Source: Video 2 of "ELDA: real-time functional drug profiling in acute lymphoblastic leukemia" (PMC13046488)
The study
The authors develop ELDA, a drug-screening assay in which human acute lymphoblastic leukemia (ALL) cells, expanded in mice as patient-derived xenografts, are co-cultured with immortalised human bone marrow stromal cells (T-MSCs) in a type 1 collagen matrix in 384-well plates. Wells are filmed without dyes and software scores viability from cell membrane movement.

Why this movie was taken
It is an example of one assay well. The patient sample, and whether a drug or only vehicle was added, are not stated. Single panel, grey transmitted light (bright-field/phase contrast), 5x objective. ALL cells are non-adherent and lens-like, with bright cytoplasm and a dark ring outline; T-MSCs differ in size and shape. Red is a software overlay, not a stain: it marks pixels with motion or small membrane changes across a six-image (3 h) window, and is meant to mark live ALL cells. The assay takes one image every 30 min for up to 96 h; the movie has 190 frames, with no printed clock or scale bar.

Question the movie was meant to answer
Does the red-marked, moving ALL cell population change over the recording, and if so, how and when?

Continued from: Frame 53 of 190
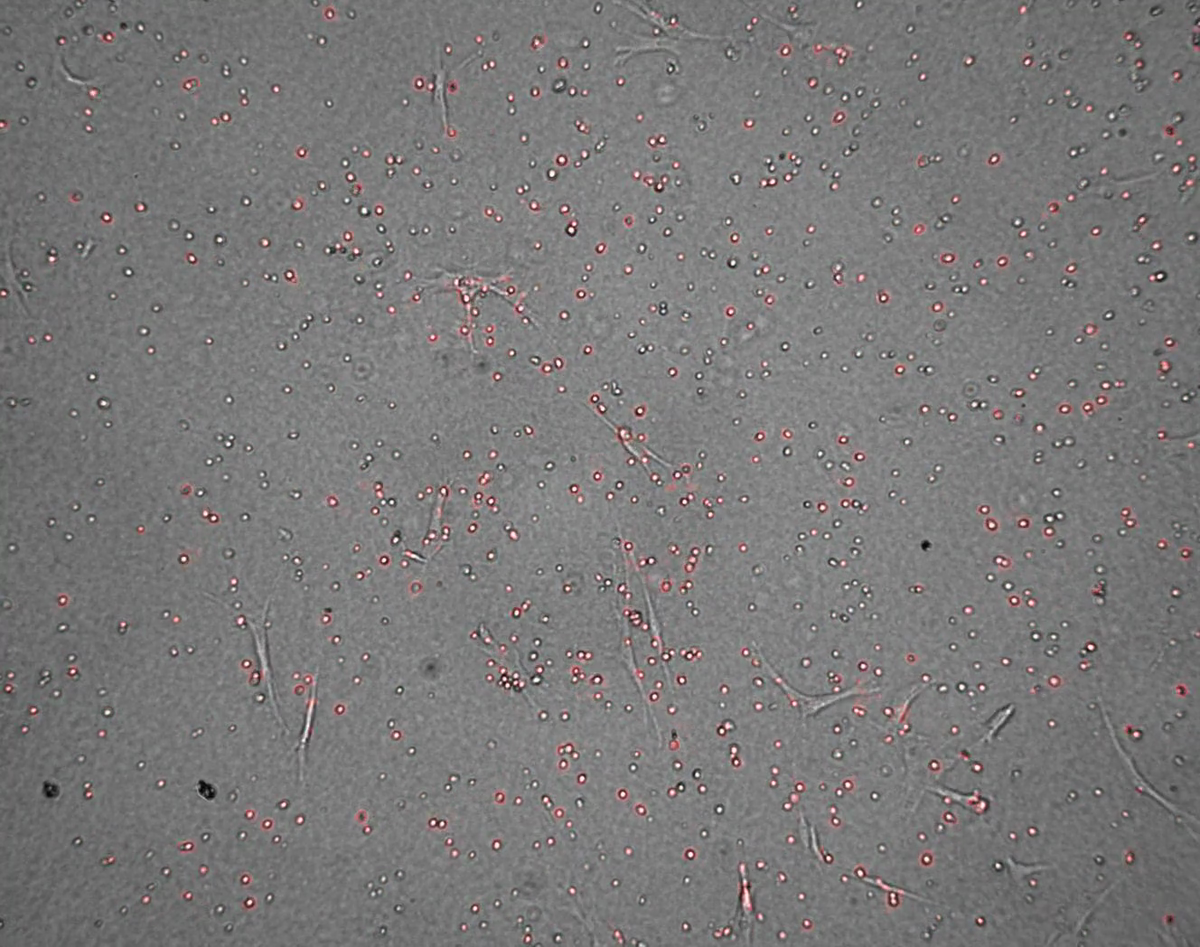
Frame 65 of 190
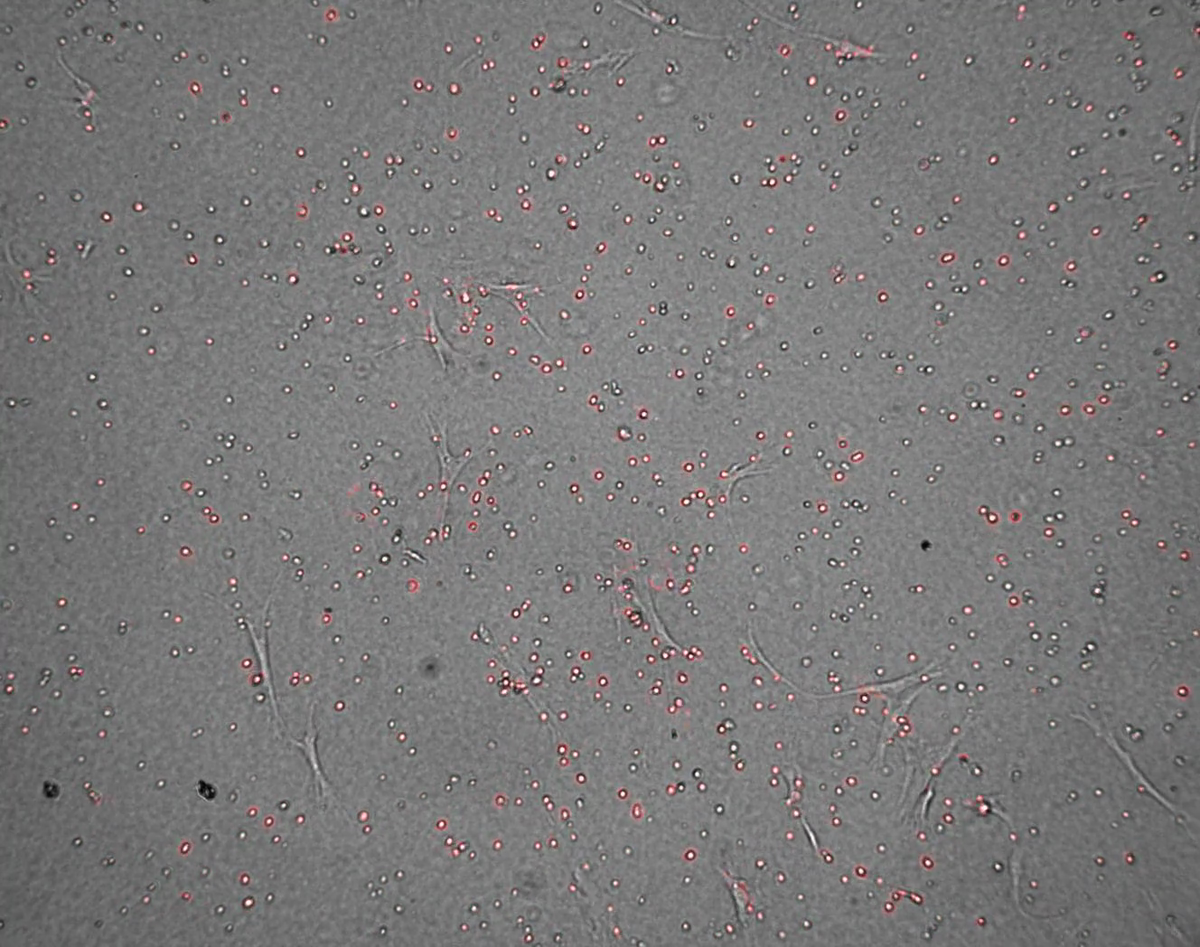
The lymphoblasts continue their steady decline to about 32 hours, when a little over four in ten carry a motion-marked rim. About two cells fall silent for each that regains a mark. The clearest loss is now at lower right and lower left, while the upper and mid-left areas, already quieter, change less. This favours slow, uneven decline over abrupt killing, but does not separate death from quiescence, and the cells that regain a mark show that silence is not always final.

The stroma keeps migrating, and its cells now disperse rather than cluster. In the group formed after the division, the two elongated T-MSCs pull apart over the second half of the interval: one moves down and left into a star shape, while the other stays as a horizontal spindle. The spindle near the centre glides down and right, then forks at its new site. Several marked lymphoblasts along its old path keep their places and remain active, so stromal contact is not needed to keep them moving over these few hours, though soluble support could still reach them.

In the pair below the centre, the left cell's long lower process fades back after about three hours, probably another rear release under actomyosin tension. Left of centre, a T-MSC advances upward and branches.

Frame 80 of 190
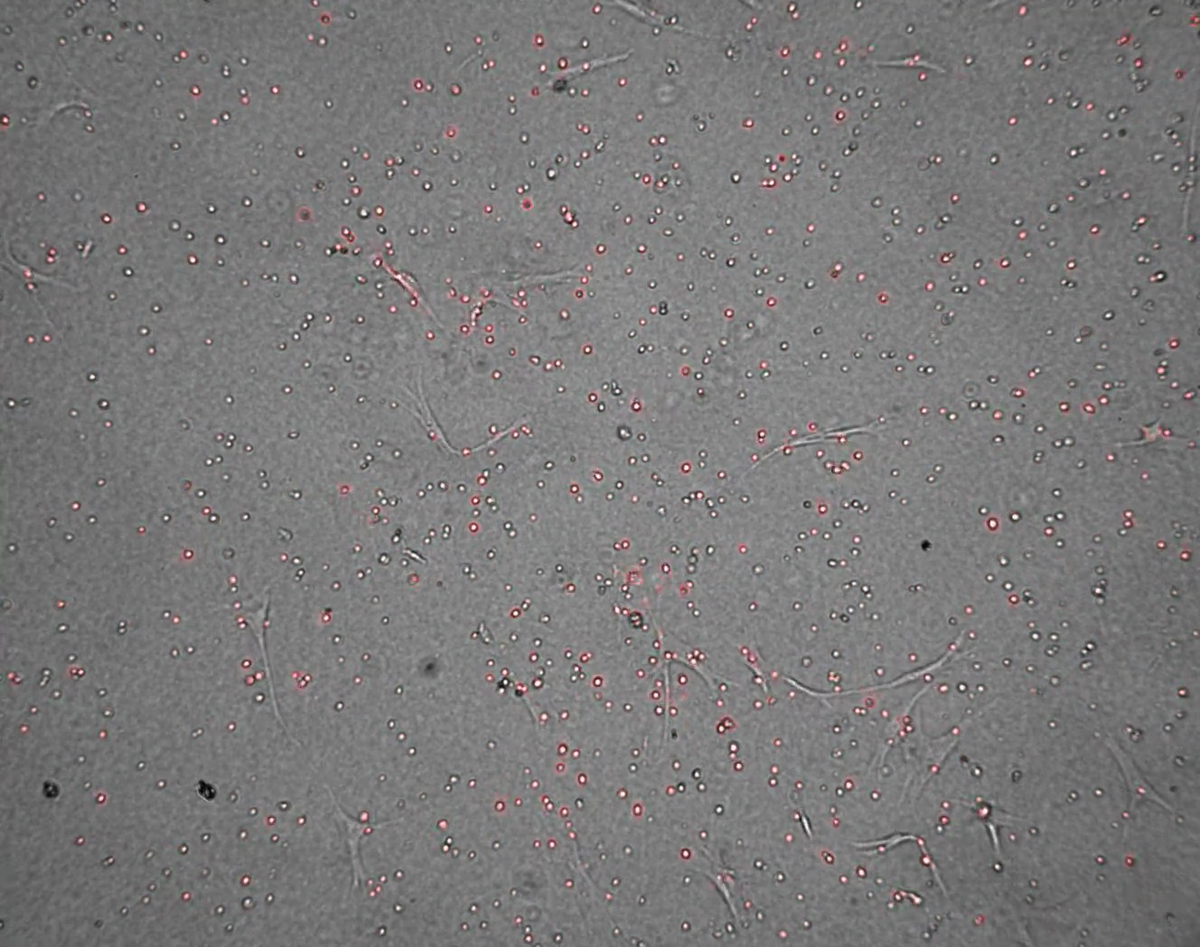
A second T-MSC divides while the lymphoblasts lose more cortical activity, to about 39.5 hours. In the upper right, an elongated T-MSC pulls in its processes, becomes a bright round body by about 35 hours and splits into two lobes within half an hour. By 36.5 hours the two daughters have re-spread and are crawling apart. A stroma that completes division is neither arrested nor dying.

The lymphoblast decline is now strongest in the centre of the well, where the marked share falls by about a third. Left of centre, many that carried motion-marked rims fall silent without moving, as does a small group just right of centre. Both groups lie where T-MSCs have moved off, so some earlier marking may have been stromal jostling, or nearby support may have mattered. Many lymphoblasts in the lower centre stay active. The silent cells remain as intact bodies, so death and quiescence are still unresolved.

The left-of-centre T-MSC withdraws its long lower process over the first few hours and spreads into a wide V. The spindle below the centre first elongates, then sends a second process downward, and finally gives up its upper end within about 1.5 hours, probably by contractile rear release. At lower left, two touching T-MSCs separate as one crawls down and forks. This contrast again favours lymphoblast-selective decline.

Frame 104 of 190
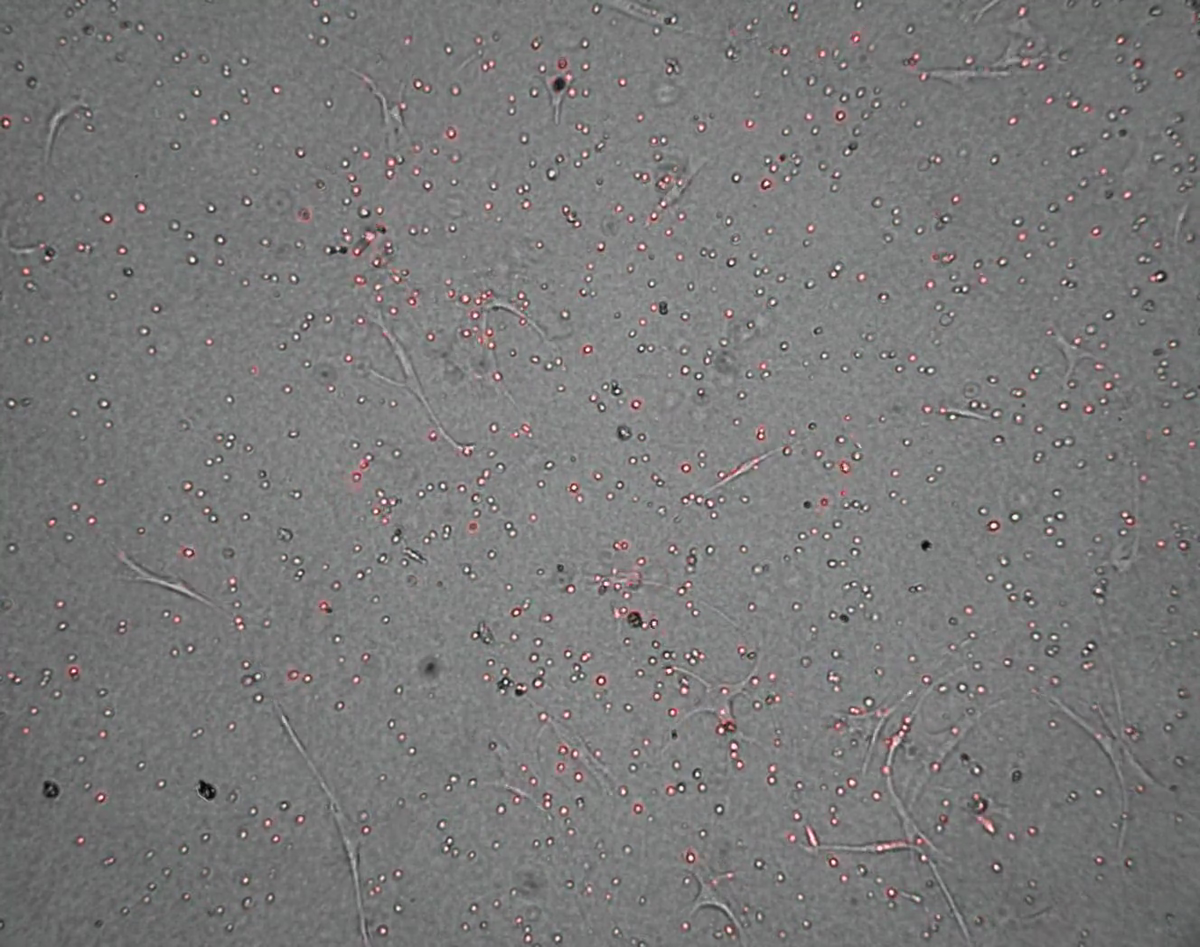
The stroma divides again while the lymphoblasts slowly lose more cortical activity, to about 51.5 hours. At the right edge, a branched T-MSC rounds abruptly into a bright body at about 40 hours, becomes elongated and two-lobed half an hour later, and by 43.5 hours two cells are moving away from the site, one up and one down. This fits mitosis.

The share of marked lymphoblasts falls only slightly, mainly in the lower left and lower centre, and many cells there stay active, so there is still no abrupt collapse. Most silent cells remain intact and in place, which leaves death and quiescence unresolved. A few bodies have instead become dark and opaque, which would fit late cell death but could also be debris.

Left of centre, the V-shaped T-MSC strengthens its upper fork, then loses its right arm within the last two to three hours, probably through contractile release as the cell repolarises upward. Several lymphoblasts along that arm keep both position and marking, so losing contact does not silence them at once. At lower left, one T-MSC migrates up and left before giving up its long tail, while another becomes a very long spindle. At lower right, an arched cell shortens, turns downward and meets a horizontal neighbour.

One strongly marked T-MSC in the upper left elongates, then pulls in to a compact form at about 48 to 49 hours, but re-extends up and right by about 50 hours and compacts again at the end. Contraction that reverses this way argues against death.

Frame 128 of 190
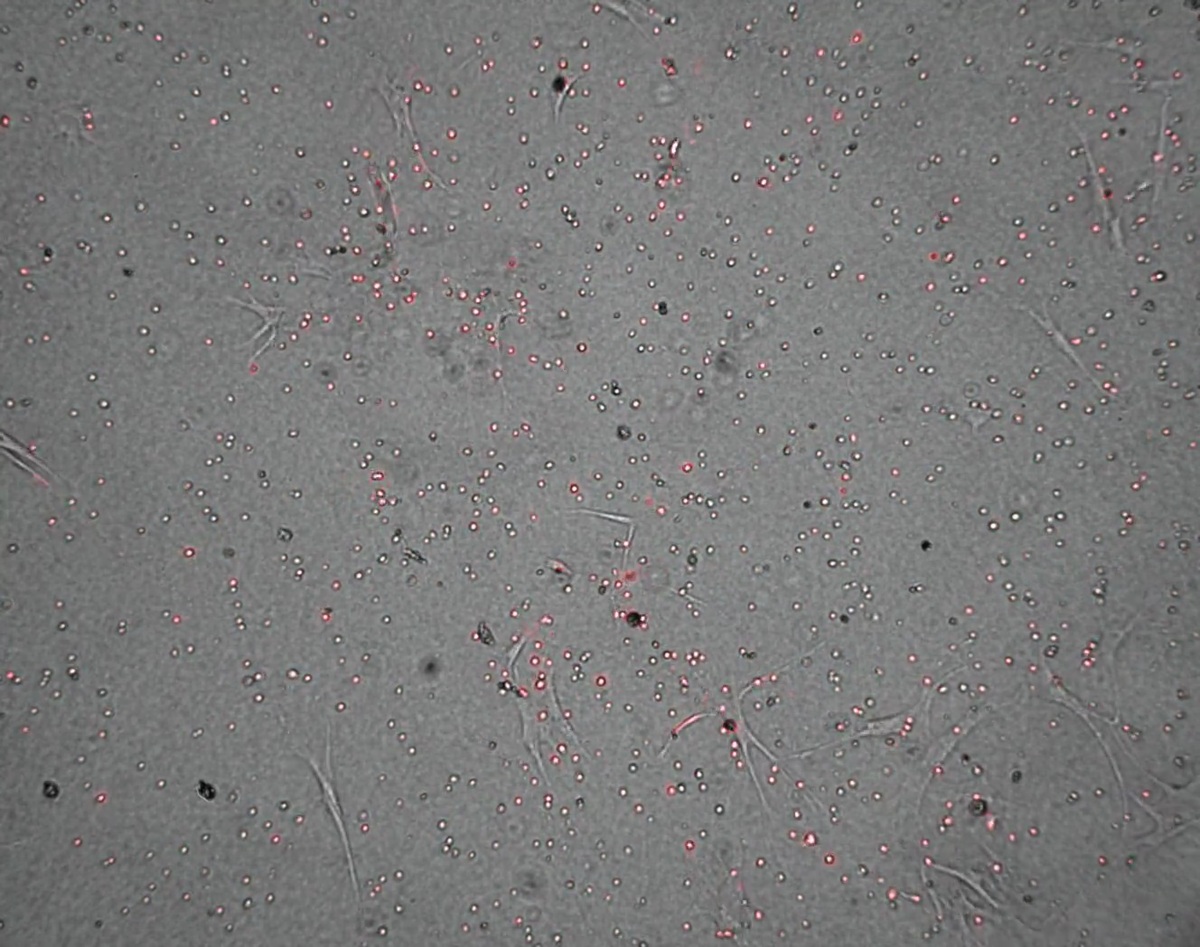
Two more T-MSCs divide as the lymphoblasts' slow loss of activity flattens out, to about 63.5 hours. Near the top, right of the midline, a T-MSC draws in its long tail and rounds by 58.5 hours, is two-lobed at 59 hours, and separates into two cells by 60 to 60.5 hours: one crawls up and left, while the other moves downward as a compact, bright cell. At upper right another rounds at about 61.5 hours and shows two bright bodies half an hour later, which then separate. Both fit mitosis, so the stroma is still proliferating.

More intact lymphoblasts fall silent, most clearly at the centre and mid-right, but the overall share with a marked rim settles at about three in ten over the last few hours. Many marked cells now lie in patches in the upper left and lower centre, where T-MSCs are crawling. Stromal support could sustain them, but jostling by the stroma would give the same signal. Dark, opaque bodies grow more numerous, as gradual death would predict, although they are still few beside the many intact silent cells.

The left-of-centre T-MSC gives up its long lower process by about 56 hours and probably becomes the branched cell that appears up and left. The spindle at the centre glides down and left, forks, then bends. At lower right, the joined pair breaks apart at about 56 to 58 hours: the arched cell withdraws, the horizontal one shortens, and thin fanned processes spread from the site. Neither rounds fully, so this is probably contraction and re-spreading. The upper-left T-MSC lengthens again by about 53.5 hours.

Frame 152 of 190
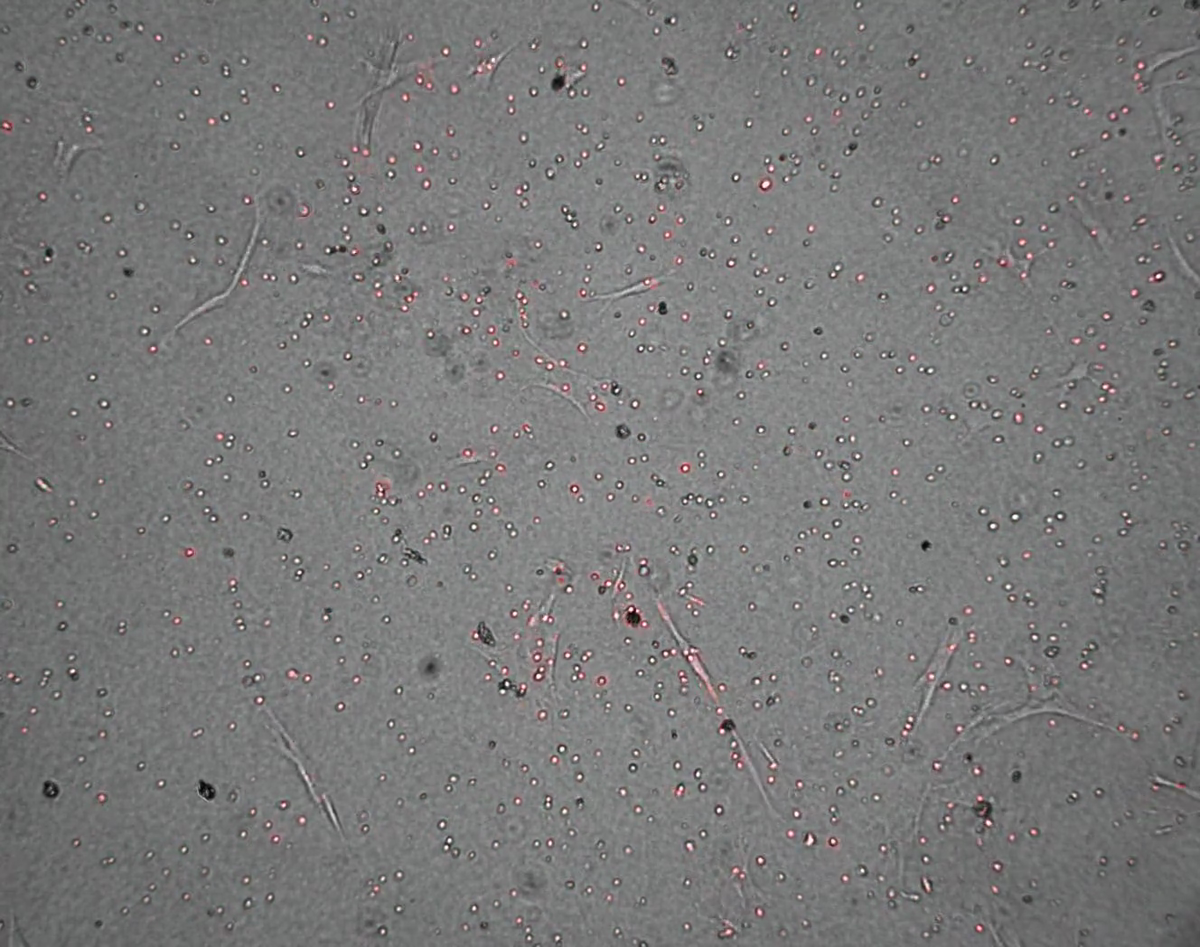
The stroma keeps dividing and migrating while the lymphoblasts' loss of activity has nearly stopped, to about 75.5 hours. A few more intact lymphoblasts fall silent in place, including a small group right of the lower-centre patch, but others regain a mark and the overall share stays just under three in ten.

In the upper left, a large T-MSC rounds into a bright, motion-marked body at about 68.5 hours, holds that shape for about an hour, and cleaves by 70 hours. From 70.5 hours its products stretch out and part: one crawls up and right, while the other spreads leftward and soon overlaps a neighbouring T-MSC. In the lower centre a smaller marked T-MSC rounds at about 70 hours, becomes two-lobed by 71.5 hours and spreads again, which is probably another division although its daughters are hard to separate.

The spindle at the centre drops its downward arm, then glides left and upward past silent lymphoblasts. Most neither move nor resume activity, so stromal passage alone rarely marks or rouses them; this favours death or deep quiescence. In the lower centre, a branched group resolves into one long, strongly marked spindle, a reminder that the overlay includes stroma and could understate lymphoblast decline.

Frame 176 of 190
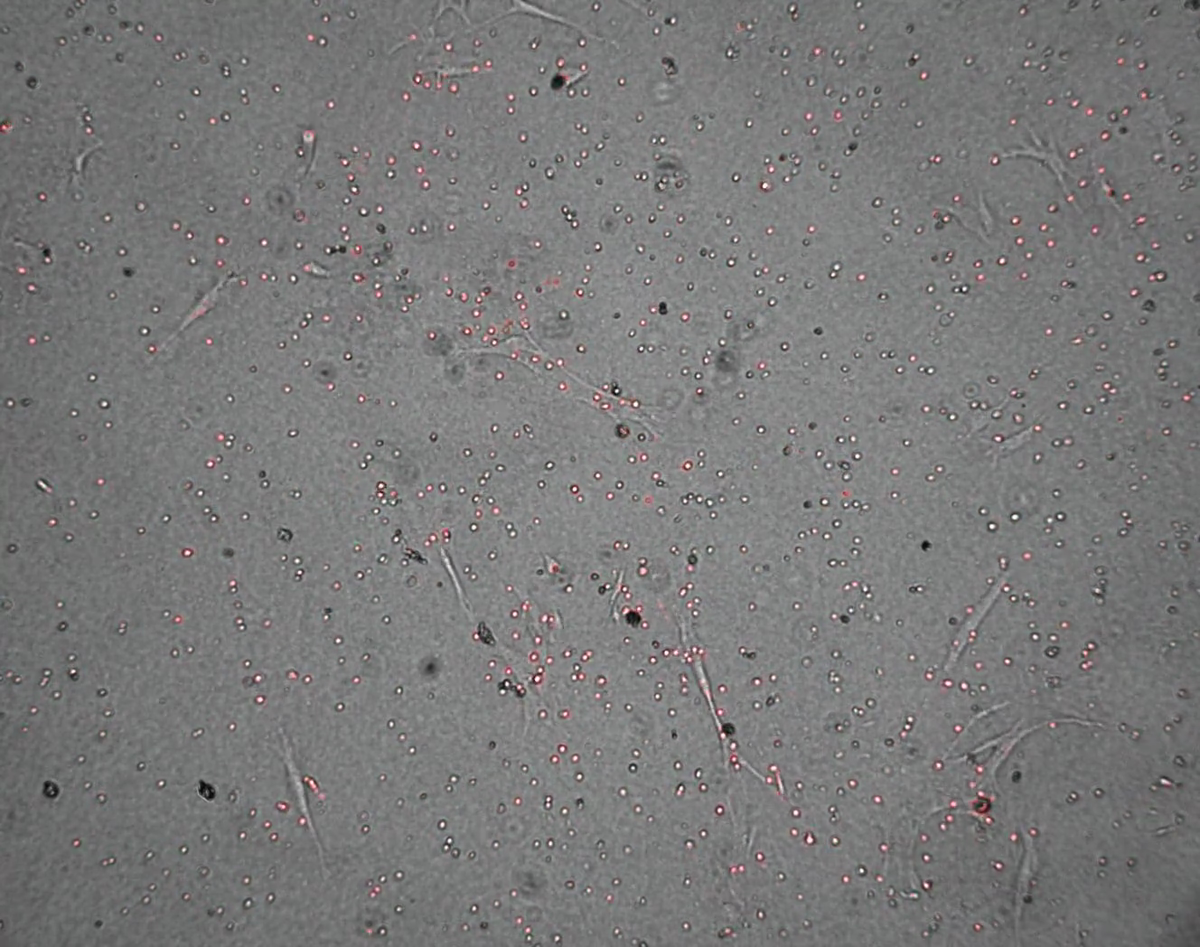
The lymphoblasts' activity holds level and even rises slightly by about 87.5 hours: the marked share goes from a little under to a little over three in ten, and twice as many tracked cells gain a mark as lose one. If these are the same cells resuming cortical remodelling, some silence was quiescence rather than death. The gain is small, though, and some returning cells lie where a T-MSC has just passed, so stromal traction or a slight focus change could also cause it.

The stroma stays vigorous. Left of centre, the small T-MSC that had glided there from the centre turns steeply and crawls down about its own length, while most lymphoblasts around its old site keep their places. Another spindle above the centre, probably the downward-moving daughter of the division near the top at about 59 hours, slides left and is lost where it meets a long stromal strand, from which a new leftward arm then appears. The long spindle at far left keeps its upper process until about 85.5 hours, then shortens within two hours, probably by rear release. In the upper left, a T-MSC pulls into a compact, bright, marked body by about 77 hours, stays mostly compact for about seven hours, then leaves leftward as a single cell. That is long for mitotic rounding and yields no visible second cell, so reversible contraction is likelier than division.

